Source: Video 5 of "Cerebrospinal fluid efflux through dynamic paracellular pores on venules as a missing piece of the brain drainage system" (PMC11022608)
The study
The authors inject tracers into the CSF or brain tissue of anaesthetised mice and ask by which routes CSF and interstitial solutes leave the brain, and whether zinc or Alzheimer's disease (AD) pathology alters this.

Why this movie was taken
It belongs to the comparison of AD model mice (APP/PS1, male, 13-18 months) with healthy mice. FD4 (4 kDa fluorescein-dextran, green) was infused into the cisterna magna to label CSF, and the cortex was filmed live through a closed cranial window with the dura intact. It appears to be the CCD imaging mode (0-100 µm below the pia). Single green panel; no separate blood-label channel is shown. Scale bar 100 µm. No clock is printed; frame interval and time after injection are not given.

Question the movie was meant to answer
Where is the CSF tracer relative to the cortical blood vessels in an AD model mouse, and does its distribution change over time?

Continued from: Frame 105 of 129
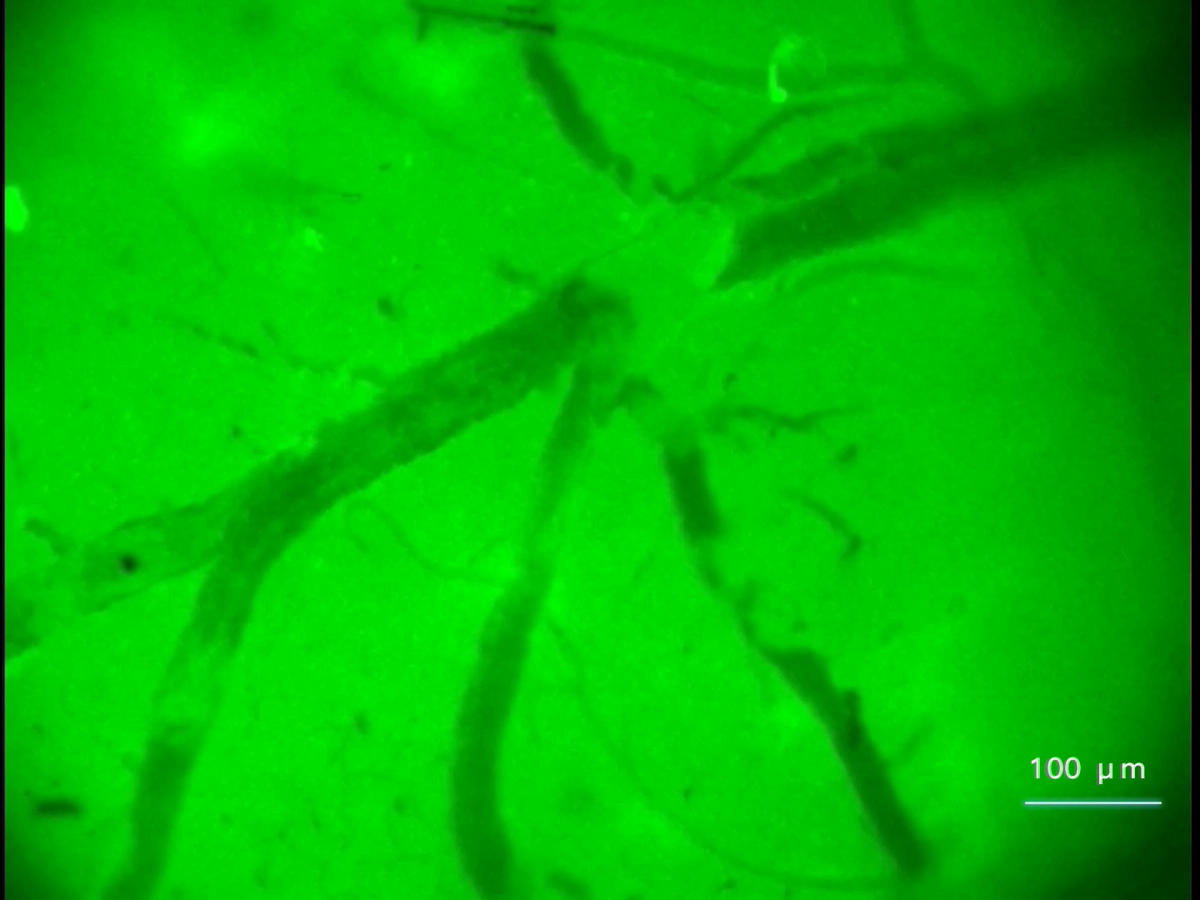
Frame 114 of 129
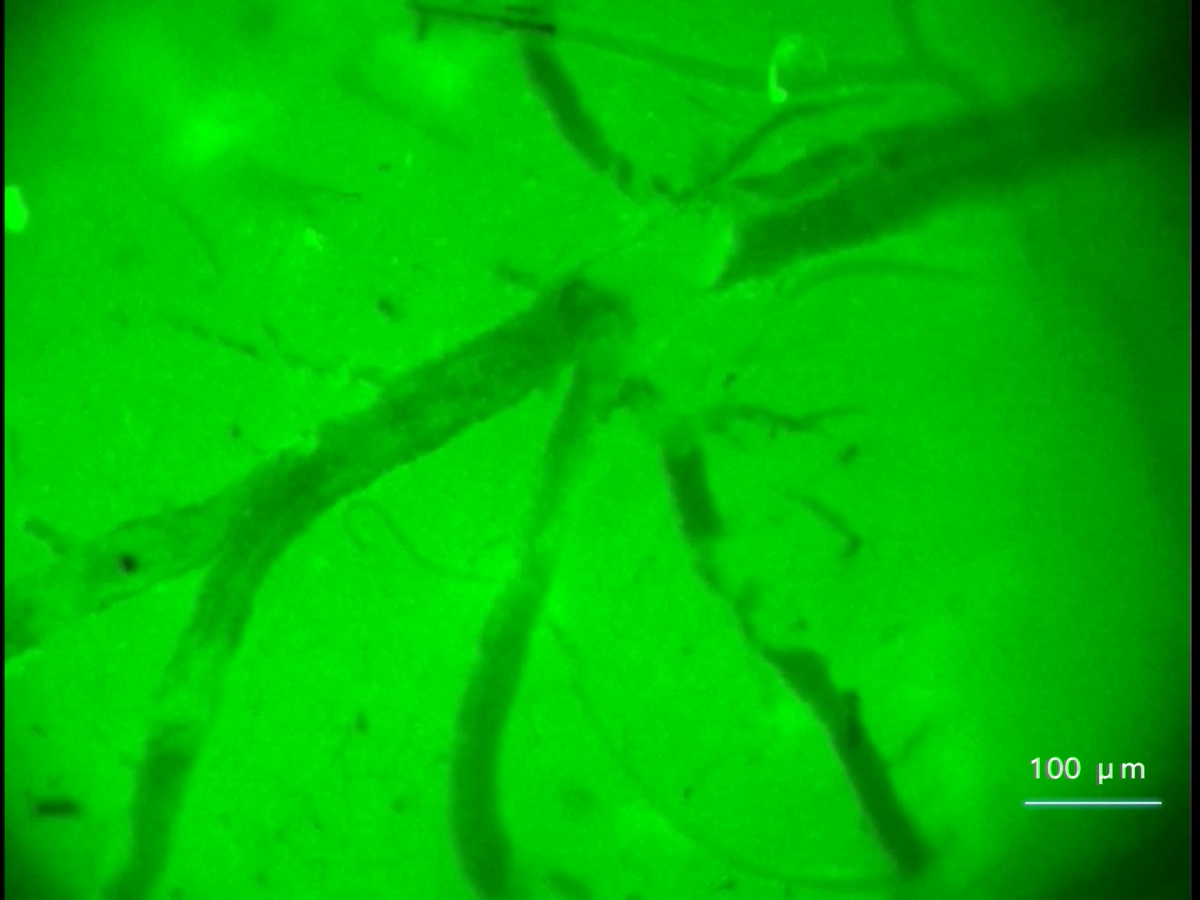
The trunk's blood moves another 2.5 µm toward the confluence, and the middle branch's contents follow. FD4 forms no new perivascular sleeve and clears from no local area, and vessel calibres hold. The right-hand branch stays still, and the bright cap at the large upper vessel keeps its enlarged size.

The hairpin process beside the middle branch can be traced around its whole bend. It is smooth, evenly thin at roughly 7 µm, and lost in the bright zone beside the middle branch's faded stretch. The other movie of this field shows it continuing over or under that branch and giving off a side twig beyond it. It therefore crosses the vessel rather than ending there, and a branched capillary fits well, although a branching fibre could look the same. I see no moving red cells in it, so it neither proves perfusion nor offers a visible route for tracer.

The trunk's dark end at the confluence stays in place while blood keeps arriving. Its lack of growth means that cells probably continue beyond it unseen.

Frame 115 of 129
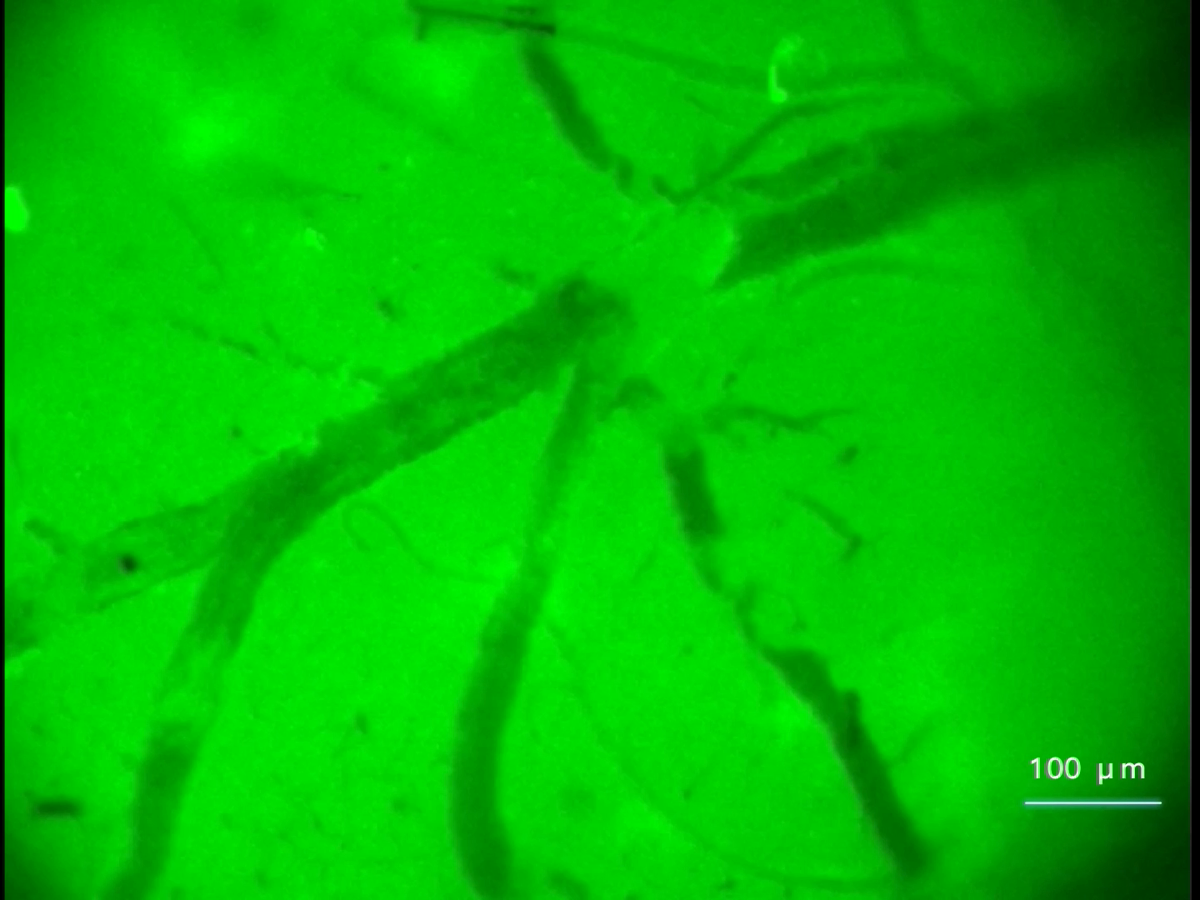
Even this single step, which brings one new image, moves the trunk's blood about 1 µm toward the confluence, while the right-hand branch and surrounding tissue stay still. FD4 neither gathers along the vessels nor clears locally. The dim margin beside the large upper vessel blends smoothly into its surroundings and ignores vessel borders, so it is uneven illumination or focus rather than a tracer-poor region.

Across the confluence, the large upper vessel keeps its blunt end and a pale lengthwise strip between its main column and a thinner dark strand. In the other movie of this field, one broad, continuous blood column covers the place of the column, strip and strand. The strip therefore probably lies within the outline of a single vessel rather than between two. It could be plasma between layers of red cells, or tracer lying over a partly emptied or flattened lumen; only the first would put FD4 inside, and this view cannot separate them.

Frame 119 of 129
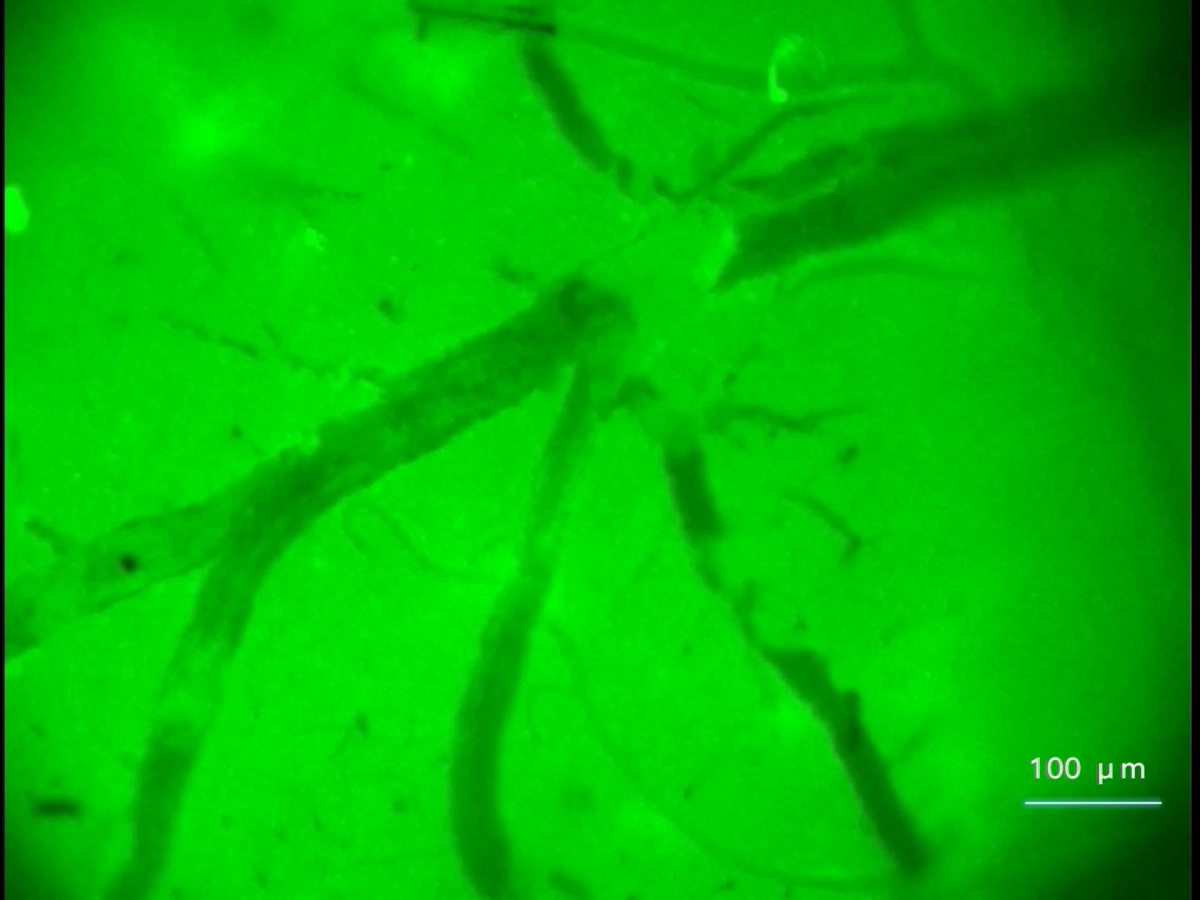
The trunk's blood gains another micrometre toward the confluence, about 34 µm since frame 1, and FD4 still forms no new perivascular sleeve. The lower-trunk break has kept its place while the column on its far side has moved toward it and the column on the other side has moved away. Red cells must therefore be passing the break, or joining from the side branch, without the break itself travelling. Free plasma between two stalled clumps cannot explain it.

The sharpness of these fixed edges limits what holds the tracer. A dextran as small as FD4 diffuses about 20 µm in water within a few seconds, so a sharp concentration step should blur in open fluid if the movie spans more than that, which is not stated. Tracer confined by a membrane, or bound to tissue, could keep its edge. In mice a thin meningeal layer separates the perivascular space of pial vessels from the subarachnoid space [PMC11291892], so such confinement above or beside these vessels is plausible. A change in lumen depth could also give a fixed edge.

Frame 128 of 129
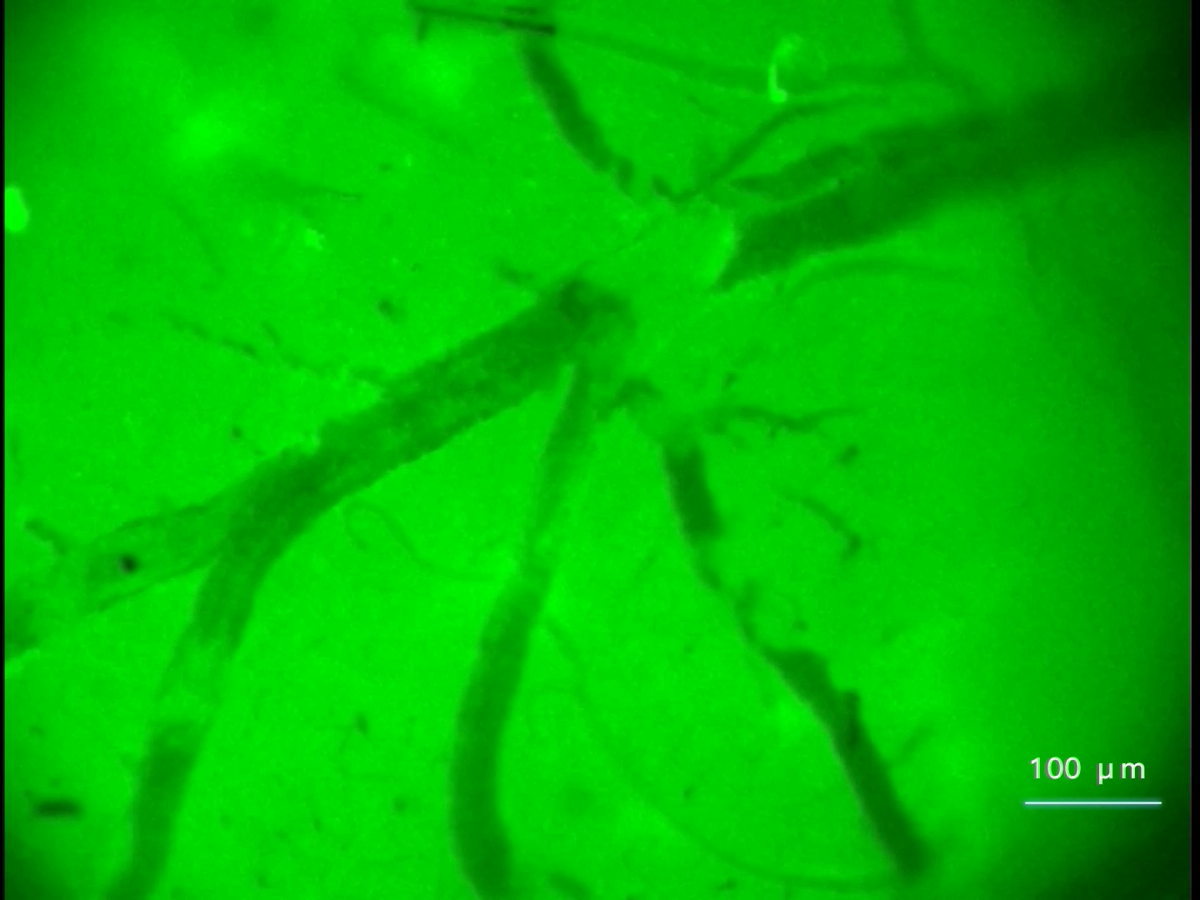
The mouse's blood ends the movie still creeping: the trunk's core has travelled about 35 µm toward the confluence since frame 1, its margins about 23 µm, and the middle branch's column about 20 µm. Faint texture in the large upper vessel has moved some 15 µm away from the confluence. A faster core than margin is what flow in a tube should show. The right-hand branch and the beads at the end of the upper branch have not moved, so these pieces hold stagnant or clotted cells, or lie outside the stream.

The bright cap at the large upper vessel now covers nearly twice its initial area and is about 8% brighter, while the gap beside it is unchanged. The bright side of the column's edge has receded by about 6 µm. FD4-rich fluid may be entering or following the blood column there, but a thinning column could instead expose tracer outside the lumen.

Elsewhere FD4 forms no sleeve and clears nowhere locally. The movie cannot prove entry into blood or tie the pattern to AD pathology.

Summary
CSF in the subarachnoid space bathes the pial vessels and exchanges solutes with the cortex, partly along perivascular spaces. FD4 infused into the cisterna magna had reached this region by frame 1 and lay throughout the areas between vessels. The vessels appeared as dark columns, probably because packed red cells absorb light and hold little tracer. These columns faded or broke at the confluence, in the lower trunk and along the middle and right-hand branches. Another movie of the same field shows that the trunk and large upper vessel are one vessel.

Blood crept in one direction through frame 128. Patches in the trunk's core moved about 35 µm toward the confluence and those at its margins about 23 µm; the middle branch's column moved about 20 µm. Faint texture in the upper vessel moved away from the confluence, as in tributaries draining into a larger vein. The right-hand branch stayed still. The pale breaks also stayed fixed, so overlying tracer or a shallow lumen explains them better than stalled plasma gaps. Drift slowed by about frame 40. Real elapsed time is unknown.

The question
Partly. FD4 lies widely between the vessels and over or within their pale segments, without distinct sleeves along most walls, and this broad pattern holds from frame 1 to 128. One local change is measurable: from about frame 40, the bright cap against the large upper vessel's blunt end nearly doubles in area and brightens by about 8%, while the gap beside it does not change. FD4-rich fluid may be following the red-cell column there, but widefield imaging without a blood label cannot separate lumen, wall and overlying CSF. Entry into blood is therefore possible, not shown, and without a healthy mouse the movie says nothing about an AD effect.

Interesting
1. Blood in the trunk and middle branch drifts slowly toward the confluence, with core faster than margin, while the right-hand branch and upper-branch beads stay fixed (frames 1-128). I am confident of the trunk's drift and moderately confident of drainage into a vein. Slowing could come from vascular disease, anaesthesia, window preparation or circulatory failure. Labelled red cells, line scans with known timing and heartbeat monitoring in both genotypes would test it.

2. The bright cap grows as the upper vessel's column edge recedes by about 6 µm (frames 40-128). It could be tracer-rich plasma or CSF taking the place of red cells, or tracer uncovered outside the lumen. My confidence that it grows is high; in intraluminal FD4, low. Two-photon sections with an intravenous dextran of another colour, plus blood sampling for FD4, would separate these.

3. The lower-trunk break keeps its outlined margins while blood moves on both sides, and it recurs in another movie of the field. A confined tracer layer or a flattened lumen is likely, with moderate confidence. Optical sections through the break would show which.

